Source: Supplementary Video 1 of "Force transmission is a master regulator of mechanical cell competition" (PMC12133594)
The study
The authors culture together cell types that differ in how strongly they adhere to their neighbours, through the adherens junction protein E-cadherin (E-cad). They film the mixed layers, measure mechanical stresses and use physical models to ask how mechanics affects the interaction between cell types. They use patient-derived tumour cells and epithelial cell lines.

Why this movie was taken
It shows the tumour model. Cells come from a human triple-negative metaplastic breast cancer grown as a xenograft, then cultured as a flat layer. It holds two cancer cell populations: epithelial cells with E-cad (E-cad+) and mesenchymal cells without it (E-cad−). At the start, clusters of E-cad+ cells are surrounded by E-cad− cells. No drug treatment is mentioned. Single panel, phase contrast only, with no fluorescent marker, so the populations are not colour-coded. One frame every 10 min, 101 frames; the printed clock runs from 0.0 to 16.7 hours. Scale bar 200 µm.

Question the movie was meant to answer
When the two populations share one surface, how do the areas they occupy and the cells at their boundaries behave over time?

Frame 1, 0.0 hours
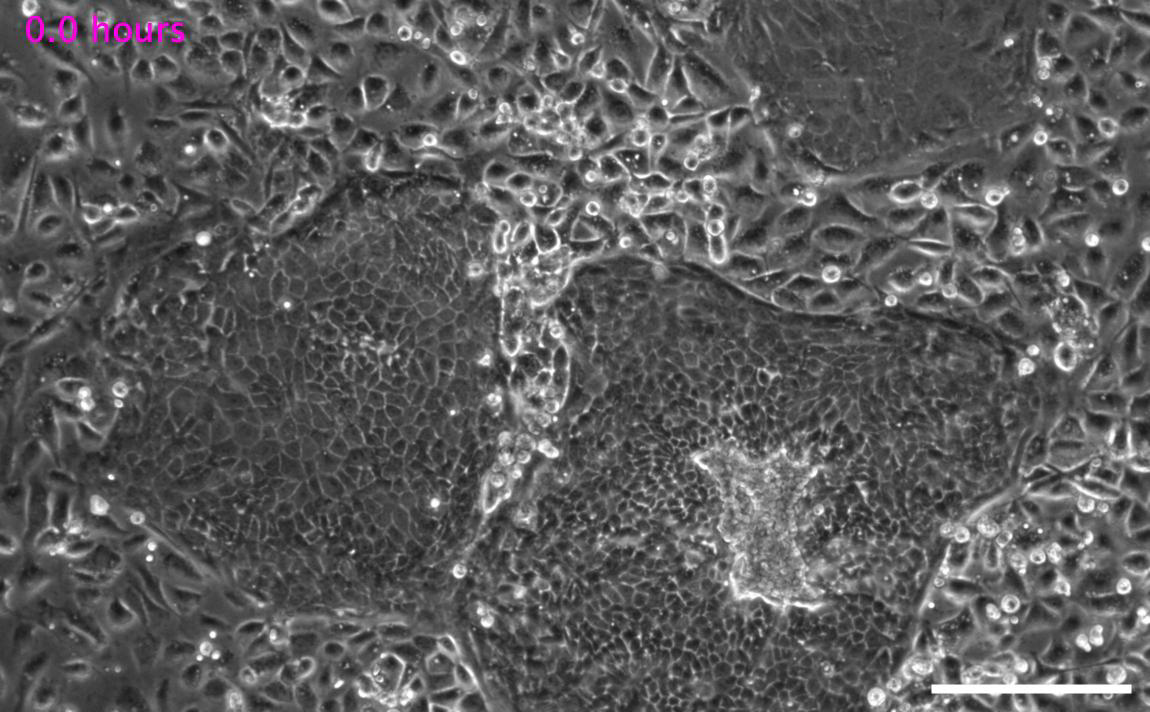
This tumour culture is a shared monolayer of two carcinoma states, and the experiment probes how a difference in adhesion affects who holds the surface. E-cad binds its counterpart on neighbouring cells and, through catenins, couples their actomyosin cortices, so E-cad+ cells can carry tension as a sheet; E-cad− mesenchymal cells lack that link and generally act more individually. With no marker, I assign identity by shape. The E-cad+ cells form at least three compact cobblestone islands, their thin, continuous junctions giving little phase contrast. The presumed E-cad− cells around them are larger, angular or spindle-shaped, with bright separate outlines that suggest weak cohesion.

The populations are already sorted, with little mixing across the borders. Along the top of the lower-right island, flattened, elongated cells follow a smooth contour, which suggests a border under tension, probably with aligned actomyosin, though phase contrast cannot show that. Between the two large islands, E-cad− cells occupy a narrow strip, where many are rounded, bright and crowded; they could be confined, dividing, loosely attached or dying. Cell packing also varies within the islands, being tighter around a bright, rough patch that may be piled-up cells or debris. One frame cannot show which border will move, or whether either population is compressed.

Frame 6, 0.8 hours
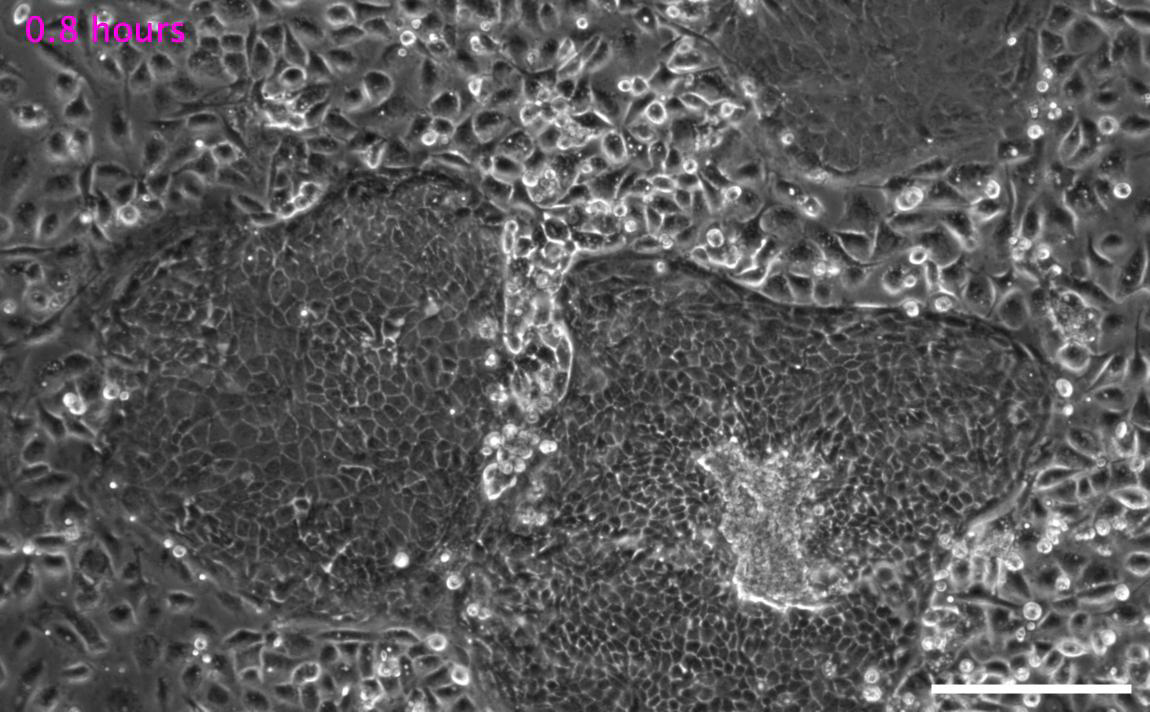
The E-cad+ islands have begun to push outward as cohesive sheets. The advance is fastest at the rounded shoulder of the lower-right island, on its outer side, which moves into E-cad− territory by about one cell width (roughly 15–20 µm in 50 minutes), while its long upper border and lower outer front gain 5–10 µm. Cobblestone several cells behind the shoulder drifts outward too, by about 5 µm, so the sheet flows behind its edge instead of only stretching at the rim. The upper border keeps its smooth rim of flattened cells, and no leader cells or single cells break away, so the junctions probably share the load along the edge. Active crawling at the rim, pressure from the densely packed interior and a retreat of the neighbours could each produce this motion.

E-cad− cells exchange places more freely outside and gather in a bright, crowded clump where the island's border bends inward. Between the two large islands, their strip loses its thin lower tail and the E-cad+ sheets come close together there, so the E-cad− cells are probably being squeezed out or displaced. The rough patch stays put, which argues against loose debris.

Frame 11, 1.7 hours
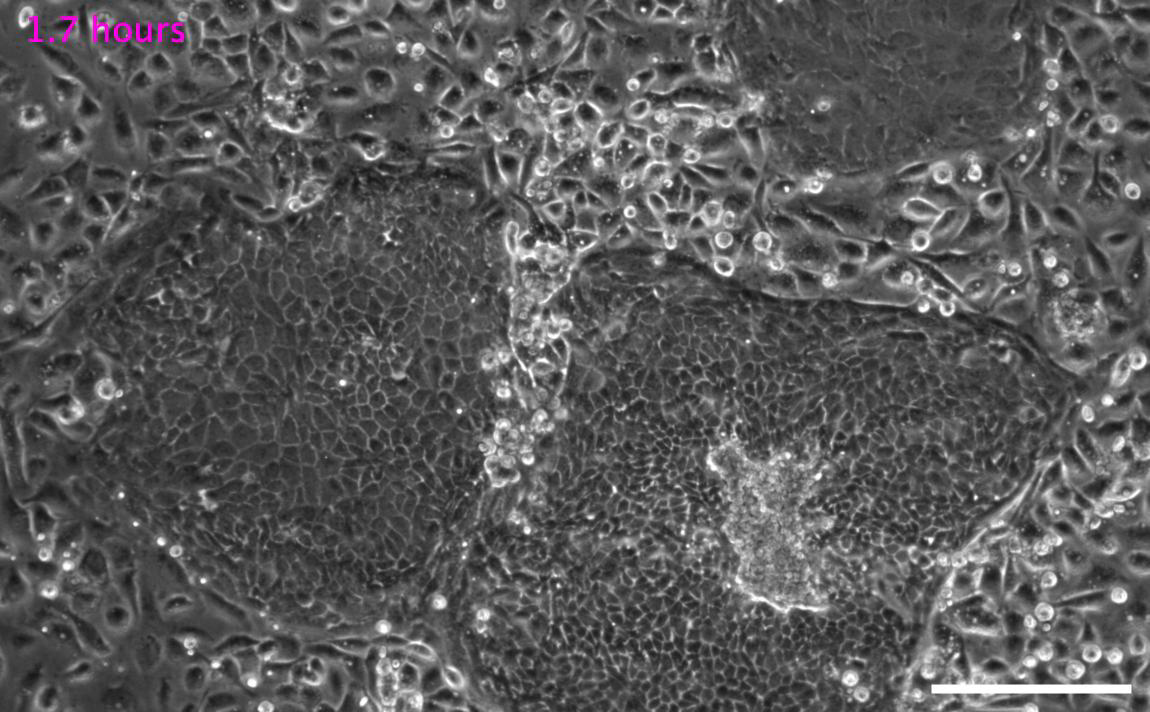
The lower-right E-cad+ island keeps advancing as one sheet, but its outer shoulder now tapers to a point, moving roughly 20 µm into E-cad− territory while its upper border stays almost in place. The front below this tip straightens as the inward bend flattens out, and long, narrow cells line up along it. Their identity is uncertain: they may be E-cad+ rim cells stretched under tension, or E-cad− cells flattened against the front. A contractile rim could straighten the bend, but would tend to round off a point, so local crawling or traction probably draws out the tip.

E-cad− cells above the upper border also lengthen, many roughly parallel to it, which suggests guidance or confinement by the island.

Between the two large islands, the E-cad− strip grows brighter and more crowded with rounded cells, yet it barely shortens. This suggests confinement; the expulsion I proposed earlier is not yet evident. Below it, the two sheets meet along a seam of elongated cells.

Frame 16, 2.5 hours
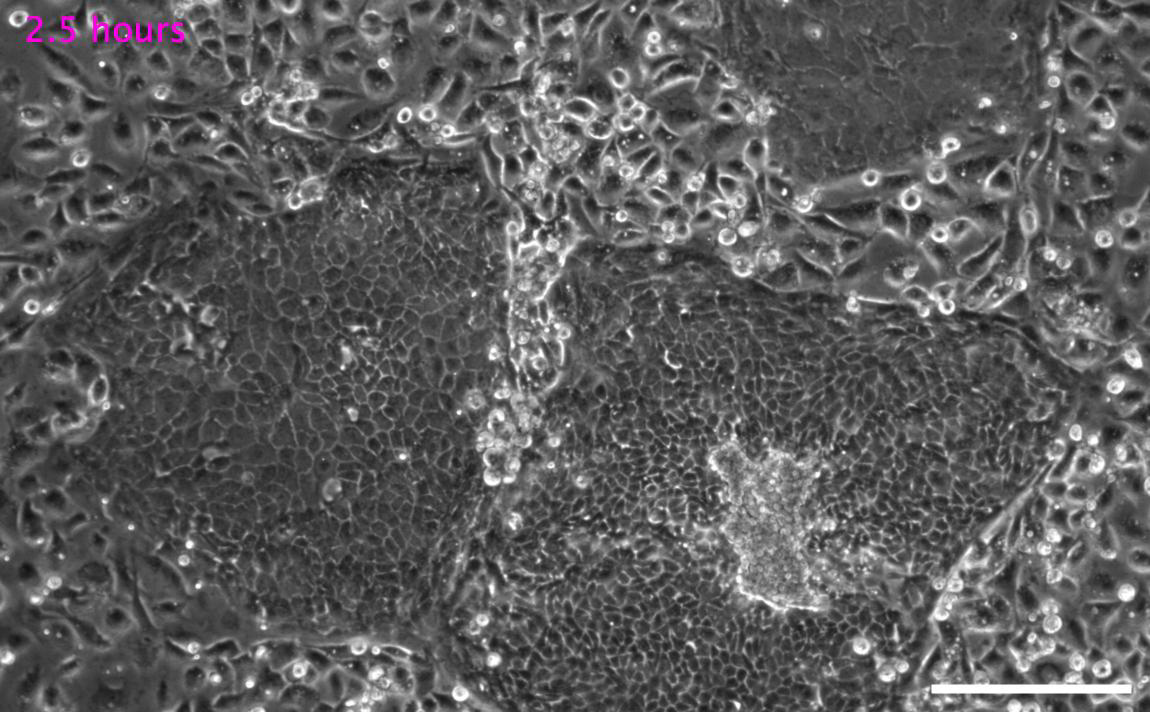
The E-cad+ sheets keep gaining ground slowly, now over a broader front than before. The upper border and the lower outer front of the lower-right island each advance roughly 5–10 µm in 50 minutes, so the whole edge moves outward together. The outer end of the upper border moves least, about 5 µm, where the neighbouring bright clump sits against it. The point described earlier persists as a blunt lobe beneath that clump, so it was not a lasting leader-like protrusion. Long cells still lie along the straight front below it, and no single cells break away, which fits load-sharing through junctions.

The mouth of the E-cad− strip narrows by some 15 µm as the corner of the lower-right sheet closes in. Its lower end hardly moves, and rounded cells remain packed there. The strip is therefore being pinched from the side more than emptied along its length. Lateral pressure would explain this, but so would sheet crawling onto space given up by weakly attached E-cad− cells; phase contrast cannot separate the two. Farther from the islands, E-cad− cells continue to change shape and neighbours individually.

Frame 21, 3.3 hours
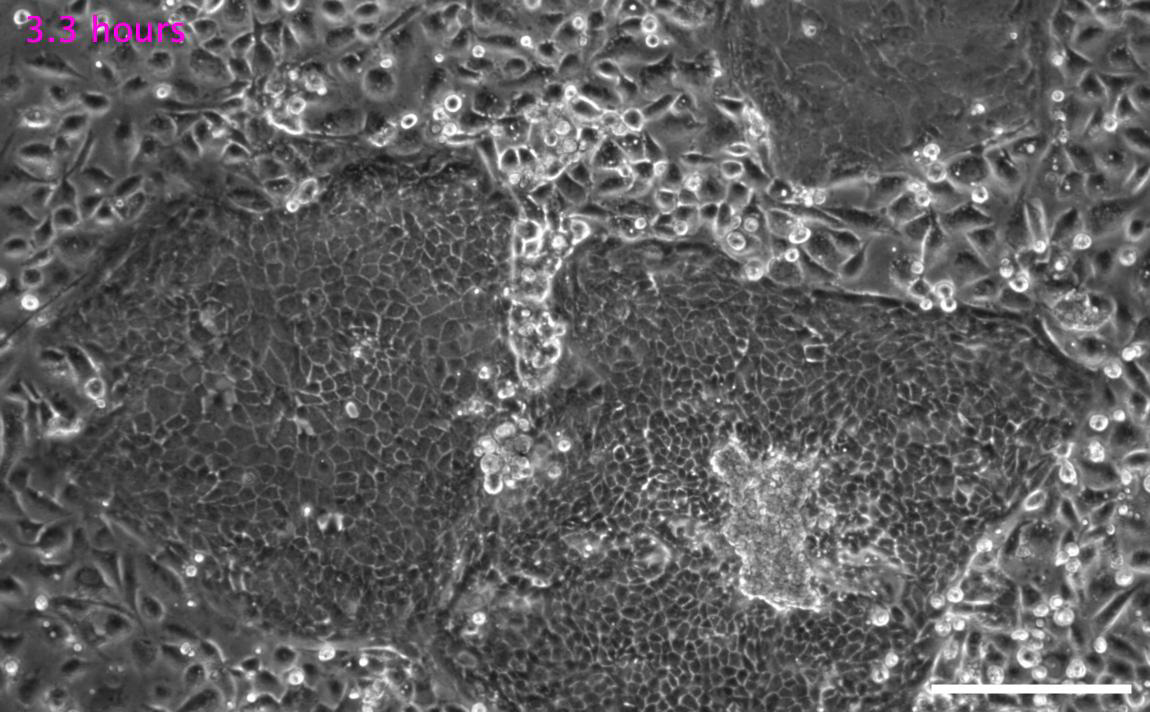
The E-cad− strip between the two large islands is separating into two parts. Within about 20 minutes its attached upper portion gathers behind a smooth, rounded lower end, leaving the clump of round cells below it as a distinct cluster with only a few scattered cells between. Over the next half hour this end draws back about 10 µm, while the E-cad+ border at the strip's mouth advances by nearly as much. The attached part therefore shifts toward its parent territory without shortening much, and confinement still fits better than emptying. The round cells that I counted as the strip's lower end may instead be loosely attached or pushed up on top of the E-cad+ layer. Closing of the sheets beneath them is plausible, but phase contrast cannot show depth.

The outer lobe of the lower-right E-cad+ island gains roughly 15–20 µm as a continuous cobblestone sheet. The upper border and the straight outer front advance as well, by about 4–8 µm each, with a few round cells parked on the upper border, so the lobe only runs ahead of a general expansion. The adjacent bright clump becomes a compact, rounded pocket beside this border, which suggests local squeezing or contraction.

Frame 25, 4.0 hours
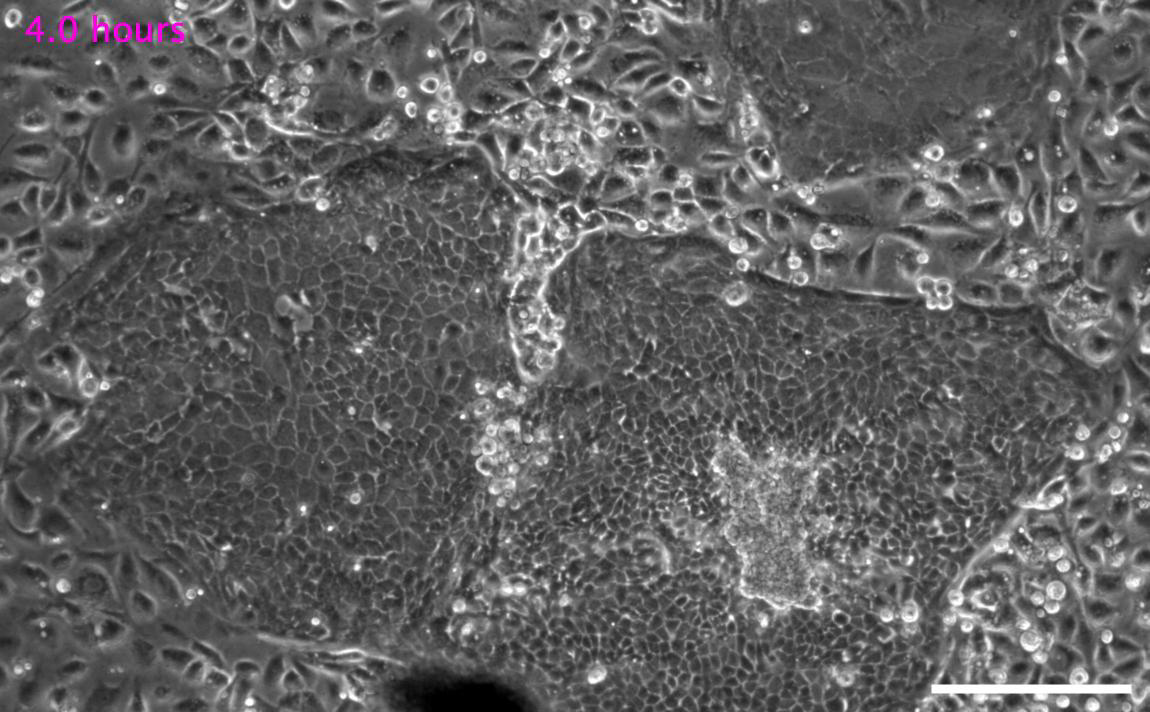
The rounded E-cad− cells that split off from the strip are now spreading apart. Over about 40 minutes their compact cluster loosens into many separately outlined round cells, scattered back toward the strip and over ground where E-cad+ cobblestone lies on both sides. Such easy rearrangement suggests that they hold weakly to the substrate and to one another, and it favours the idea that they sit on top of the sheet, though phase contrast cannot prove depth or show whether they are alive. The attached strip above keeps its length, although its rounded end draws back another 10 µm as the border at its mouth advances by a similar amount, so it remains confined and shifts along its length without draining away.

The lower-right E-cad+ island still gains ground mainly at its outer lobe, probably 15–20 µm, while its upper border advances by about 5 µm. Its lower outer front moves about 5–10 µm and now forms a smoother arc lined by narrow cells, as expected if junction-coupled cells share tension. The bright pocket beside the border lengthens around the lobe, so it deforms without being eliminated.

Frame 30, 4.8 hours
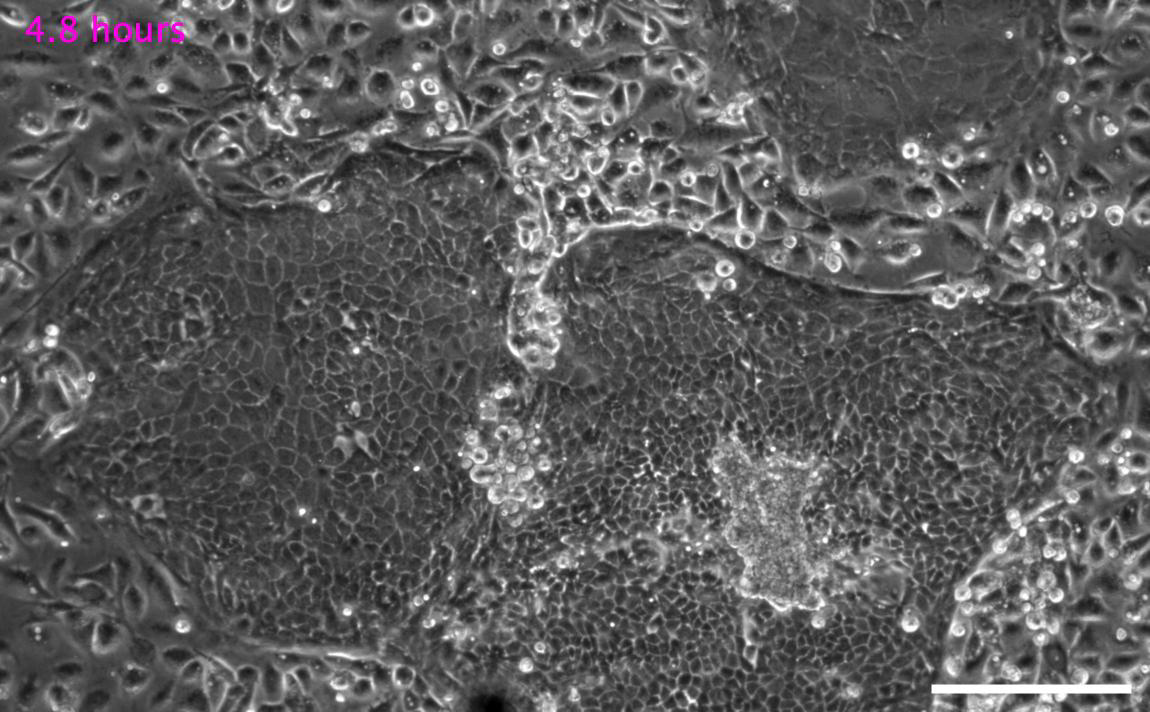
The E-cad+ sheet on the lower right now also advances beside the strip. The inner part of its upper border arches roughly 10 µm into E-cad− territory as a smooth, unbroken curve, while the stretch farther along moves only 2–3 µm. Bowing toward the neighbours would fit a tensed rim pushed from the E-cad+ side, but collective crawling could shape it too. E-cad− cells in front pack into a compact, polygonal crowd, without single cells crossing the rim.

The arch pinches the strip's mouth further, and its rounded lower end draws back by another 10 µm, so both ends of the strip keep shifting the same way. The outer lobe also gains roughly 15–20 µm, and the lower outer front keeps its slower pace of about 5–7 µm.

The detached round cells rearrange but remain clustered, so the spreading I described did not continue. They evidently keep some attachment, whereas isolated round cells and pairs over the E-cad+ sheet below shift several cell widths within 10 minutes, as loose cells on top would.

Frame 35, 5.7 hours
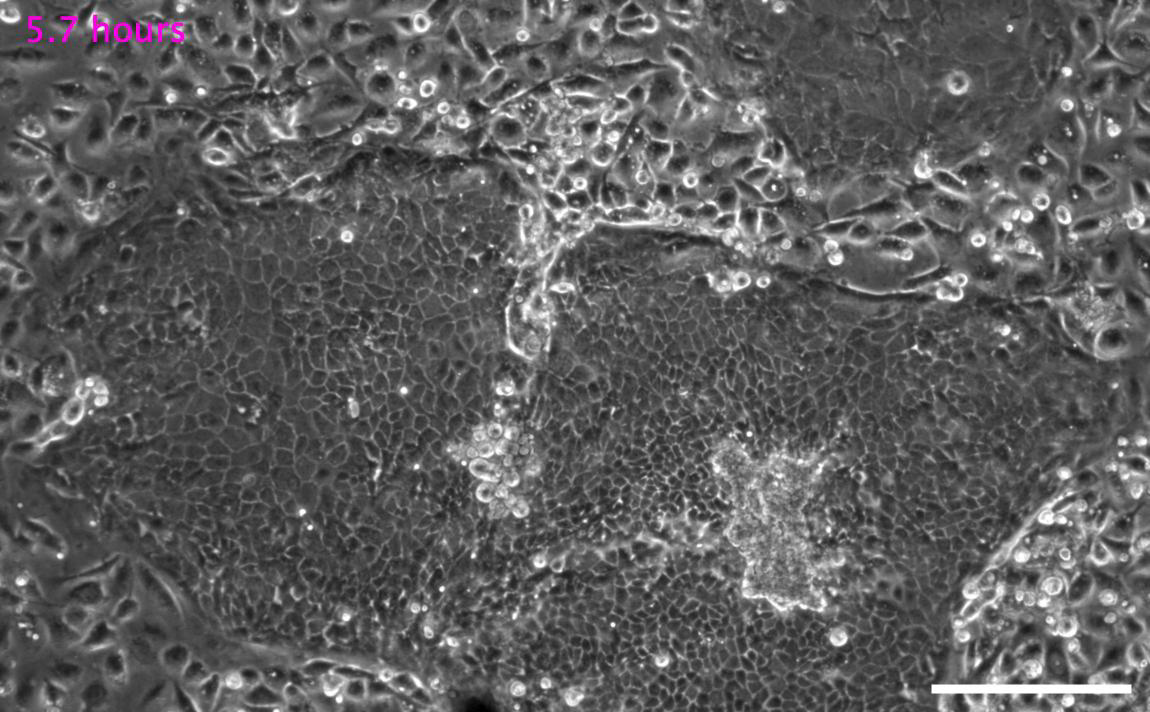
The E-cad+ sheets keep closing around the E-cad− strip, which now thins more than it shortens. Its neck draws down to a narrow cord of bright outlines while the lower end retracts only about 10 µm, with far fewer separate round cells inside. Cells have therefore flattened, moved up the strip or left the surface; these frames cannot say which. Below it, the detached cells pack into a tighter, partly angular clump, so they evidently cohere or are being gathered together.

The lower outer front advances another 5–8 µm as an unbroken edge, much the same pace as before, while the arched upper border moves 5 µm or less. Such even progress fits steady spreading of the sheet better than bursts at single sites. The left island's lower margin also pushes outward and the E-cad− pocket on its outer side thins, so encroachment is not limited to one island.

Thin flaps beside and below the rough patch disappear, and regular cobblestone shows where they lay. This supports loose material overlying a living sheet, though the patch itself stays firmly in place.

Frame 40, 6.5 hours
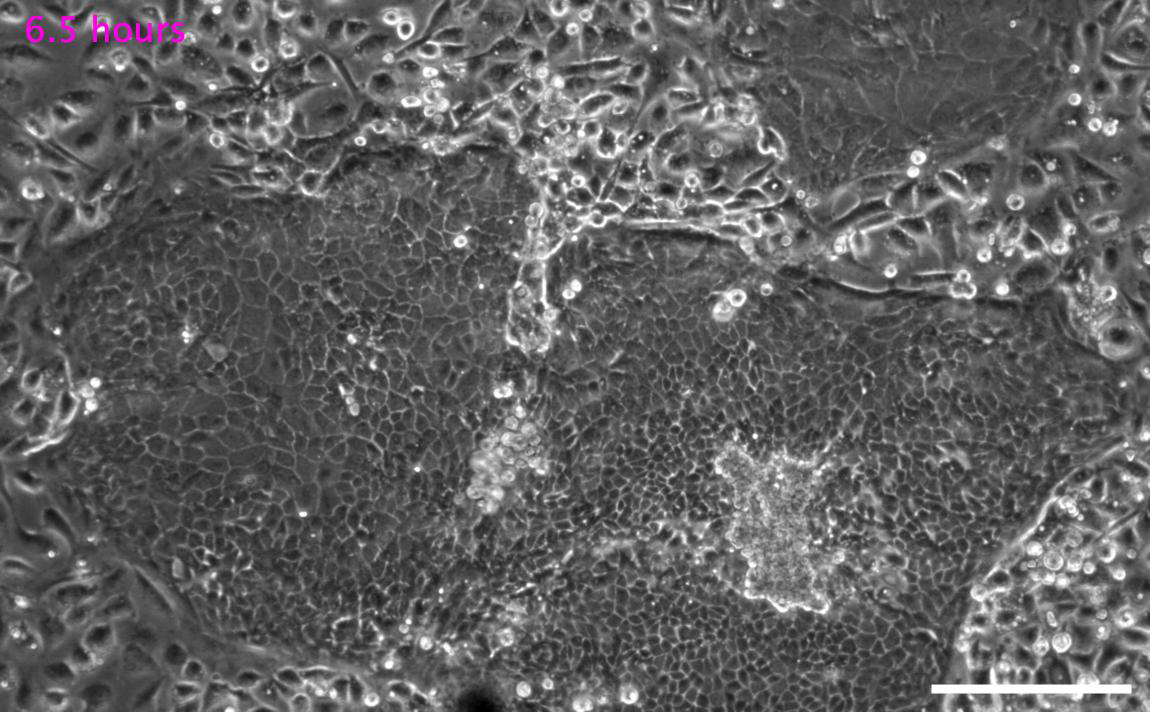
The E-cad+ sheets keep advancing on their outer sides at a steady pace, while the strip between the large islands nearly stalls. The lower-right island's lobe and lower outer front each gain about 7–10 µm. The lower front's layered, elongated edge cells thin into one smoother, continuous rim, as expected if coupled cells straighten a tensed boundary. More E-cad− cells behind it are round and bright, which could mean crowding, weakened attachment or division. The arched upper border holds.

The E-cad− strip keeps its length and narrow neck, and several angular cells are again distinct in its lower end. This weakens the idea that its cells left the surface; some had probably just flattened. The detached clump below stretches along the line of the strip without scattering, so its cells still cohere, perhaps while being carried by slow flow beneath.

Within the lower-right sheet, neighbours arrange radially around one point, and at about 6.2–6.3 hours a single cell rounds up there between them, then loses that shape. No daughter pair appears and only small bright specks remain, so extrusion or death fits better than division, and the sheet stays closed around it.

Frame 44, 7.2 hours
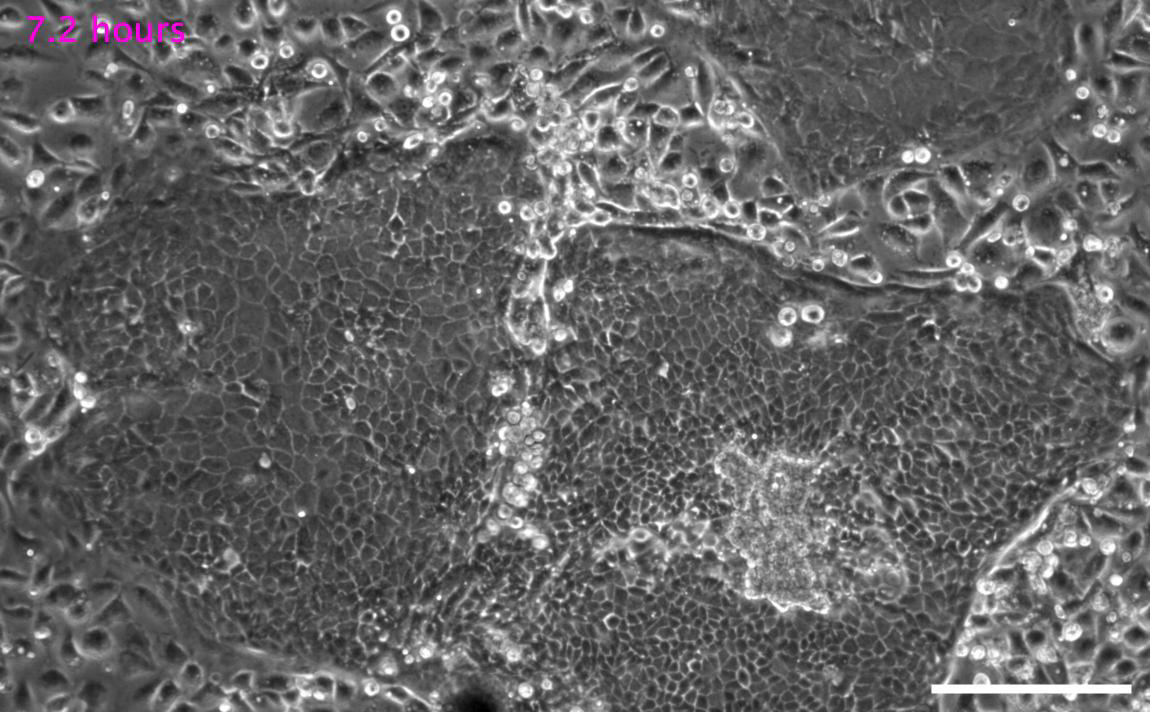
The two large E-cad+ islands keep pinching the E-cad− strip between them, so its lower part now looks like a nearly closed pocket. A bright outline crosses its neck from about 6.8 hours, while its rounded end stays put. That fits lateral confinement better than cells draining away, though a complete cut-off is not visible.

The lower-right island's upper border joins into one continuous, smooth arc where there was an irregular break, and its outer part gains roughly 10–15 µm. The long, thin cells along it fit a coupled, contractile rim, although coordinated crawling could also smooth it. The lower outer front barely moves, so expansion remains uneven.

Below the strip, the detached cells change from a broad clump to a chain along the island seam within 10 minutes, then mostly keep that line. This is too fast and too coordinated for individual crawling, suggesting a loosely tethered aggregate displaced by fluid. A trio of round cells drifts about 60 µm over intact cobblestone, again implying cells on top.

